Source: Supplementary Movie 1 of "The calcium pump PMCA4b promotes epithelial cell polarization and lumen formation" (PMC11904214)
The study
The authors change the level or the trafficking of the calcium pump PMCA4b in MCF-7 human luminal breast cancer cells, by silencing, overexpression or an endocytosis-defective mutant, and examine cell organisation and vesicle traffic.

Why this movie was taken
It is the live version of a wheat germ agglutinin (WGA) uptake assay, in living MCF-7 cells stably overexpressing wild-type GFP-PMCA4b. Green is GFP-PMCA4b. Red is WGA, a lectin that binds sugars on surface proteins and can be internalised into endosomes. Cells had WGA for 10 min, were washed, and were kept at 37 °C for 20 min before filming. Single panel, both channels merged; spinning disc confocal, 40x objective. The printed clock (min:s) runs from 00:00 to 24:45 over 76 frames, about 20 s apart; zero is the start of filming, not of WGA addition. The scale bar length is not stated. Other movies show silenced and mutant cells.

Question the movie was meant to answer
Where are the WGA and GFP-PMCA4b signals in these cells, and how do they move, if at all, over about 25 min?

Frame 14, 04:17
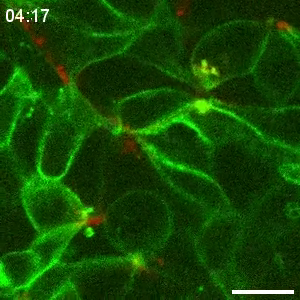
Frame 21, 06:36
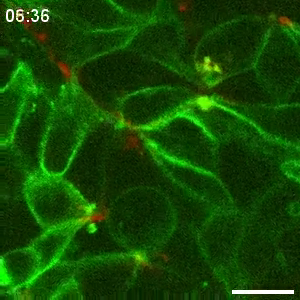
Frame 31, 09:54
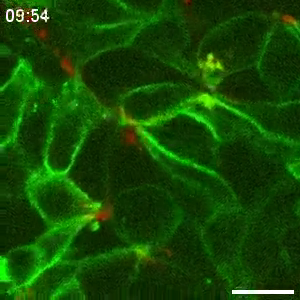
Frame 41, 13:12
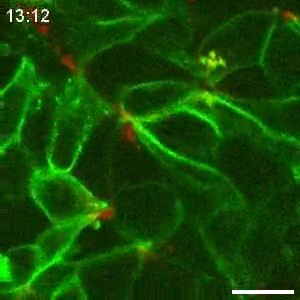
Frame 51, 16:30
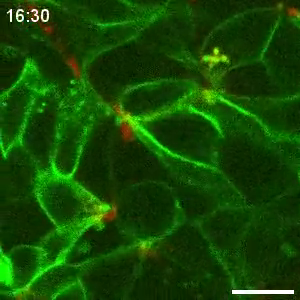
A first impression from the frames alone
Scattered WGA condenses into one lasting, compact, nearly pump-free patch within about 9 min. Seen: diffuse WGA spots and short streaks at about 07:35 become closer and brighter, then form one dense oval patch by 16:30 that keeps its outline to 24:45 while the loose spots disappear. Established: internalised WGA can collect in endosomes that cluster, and multivalent lectin can crosslink surface glycoproteins into patches. Inference: either label-loaded endosomes gather beside a vertex, or lectin and glycoprotein cap there. It starts more than half an hour after labelling, so a delayed, directed step (microtubule-based clustering or junction contraction) is possible. A patch entering the plane could also contribute.

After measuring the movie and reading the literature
Lectin patch at a junction brightens in place
At one meeting point between breast cancer cells, a faint lectin-labelled patch that was already there gets about twice as bright over ten minutes and takes in one or two nearby spots, but the spots visible around it are far too faint to supply the extra light, so most of it came from somewhere the single image plane does not show.

The deciding tests (z-stack, surface quench, endosome markers) cannot be run on this movie, and a test of my first explanation went mostly against it. What follows rests on one patch at one junction.

Seen. In the red-only copy, a WGA patch lies just below the central meeting point from the first frame. Its core signal is flat for about 20 frames, climbs smoothly from about frame 24 to frame 50 to 1.9 times, then holds. One or two spots join it. It is low in GFP-PMCA4b. Brightening, some merging and persistence are therefore confirmed.

Formation from scattered spots is not. The patch was there at the start, keeps its radius of gyration, and its thresholded area grows; clipping could hide some shrinkage. The junction as a whole does become more concentrated (12.8 to 11.1 px). But WGA within 50 px rises at least 1.2-fold. Between frames 21 and 46 the patch gains about 8,500 units, the flanks lose about 900, and the rings out to 40 px gain rather than lose. Spots visible in the plane cannot have supplied most of the increase.

Untested. The extra signal must largely come from above or below. Cell movement through the thin section is my leading cause, at about 45%. GFP outside WGA-bright pixels rises here at the same time. Against it, with local tracking clear positive coupling of the two signals appears at 1 of 7 wild-type sites and 0 of 5 mutant sites, so my earlier claim of site-by-site agreement is withdrawn; GFP also falls back while WGA stays high. Endosome delivery from other planes is about 30%, contraction 15%, capping 5%. The reader's mechanisms can be neither supported nor excluded.

Elsewhere, no other movie shows the same event. WGA gains of at least 1.4-fold occur at 3 of 3 chosen clusters in the LA-mutant field and 1 of 3 in the silenced field, with one silenced cluster falling to 0.42-fold. This speaks against a need for wild-type pump, though the sites were picked by eye.

The paper reports WGA vesicles on one side of the cell and near pre-lumens (Figs 5, 7c,d; model in Fig. 10). I found no time course, and no supplementary legend covers it. Vesicle delivery to lumen-initiation sites is known. What remains new is one live example without a mechanism.

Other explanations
1. Real delivery of WGA endosomes to the patch, mostly from above or below the plane, with fusion: about 30%. For: 1-2 spots merge in plane; WGA stays high after GFP returns; separate bodies aggregate in one LA cell. Against: no incoming stream is seen; in-plane loss is about a tenth of the gain; the patch does not shrink.
2. Contraction of the vertex crowding existing label, in plane or vertically: about 15%. For: patch to upper string 17 to 11 px; junction radius of gyration falls. Against: purely planar contraction should conserve signal within 50 px, and it rises.
3. Lectin-induced surface capping: about 5%. Against: no matching in-plane loss; onset more than 30 min after labelling. Not testable without a surface-only label.
4. Other or mixed: about 5%.
5. Display alone: rejected, since the rise before clipping is far above noise, though clipping shapes the late outline.

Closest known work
Nearest: PMC11904214 (source; opened): same cells and label, WGA vesicles gathered at one side and near pre-lumens. What is left as new: one live example of a pump-poor patch doubling in brightness and taking in 1-2 spots; no mechanism.
PMC7062744 (opened in passages): Rab11 vesicles move to a rosette centre before lumen opening in zebrafish; same kind of meeting point, different organism and marker.
PMC13547361 (opened in passages): MDCK vacuolar apical compartments, containing PMCA2, appear to fuse or coalesce and are delivered to the lumen-initiation site; calcium switch, hours, no WGA chase in the passages read.
PMC11609601 (opened in passages): apical vesicles delivered to the contact of two MDCK cells.
PMC4976216 (abstract only): Rab11/FIP5 endosomes targeted to the midbody.
Searches for WGA capping and WGA endosome clustering gave nothing closer.

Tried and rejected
Spliced or duplicate frames: none. Bleaching: none at field level. Global refocus: no matching step in LoG sharpness; mid-movie green dip is probably compression. Registration failed once and was rerun. Site-by-site WGA-GFP agreement from drift-shifted circles: withdrawn after local tracking; e.g. the upper-right vertex falls to 0.80, not 0.45, in WGA, and the lower-left GFP falls to 0.78 instead of rising. The upper-left string value of 0.06 was an artefact: it left the circle. In a check the tracker slid along that string, the top-right site left the field, and the LA rosette tracker moved far from the field drift; I do not use those three magnitudes. Half-area first suggested compaction, but it describes the junction, not the patch. One silenced cluster fell to 0.42x, so losses also occur. I first classed this as an artefact; that is not proven, so it is changed.

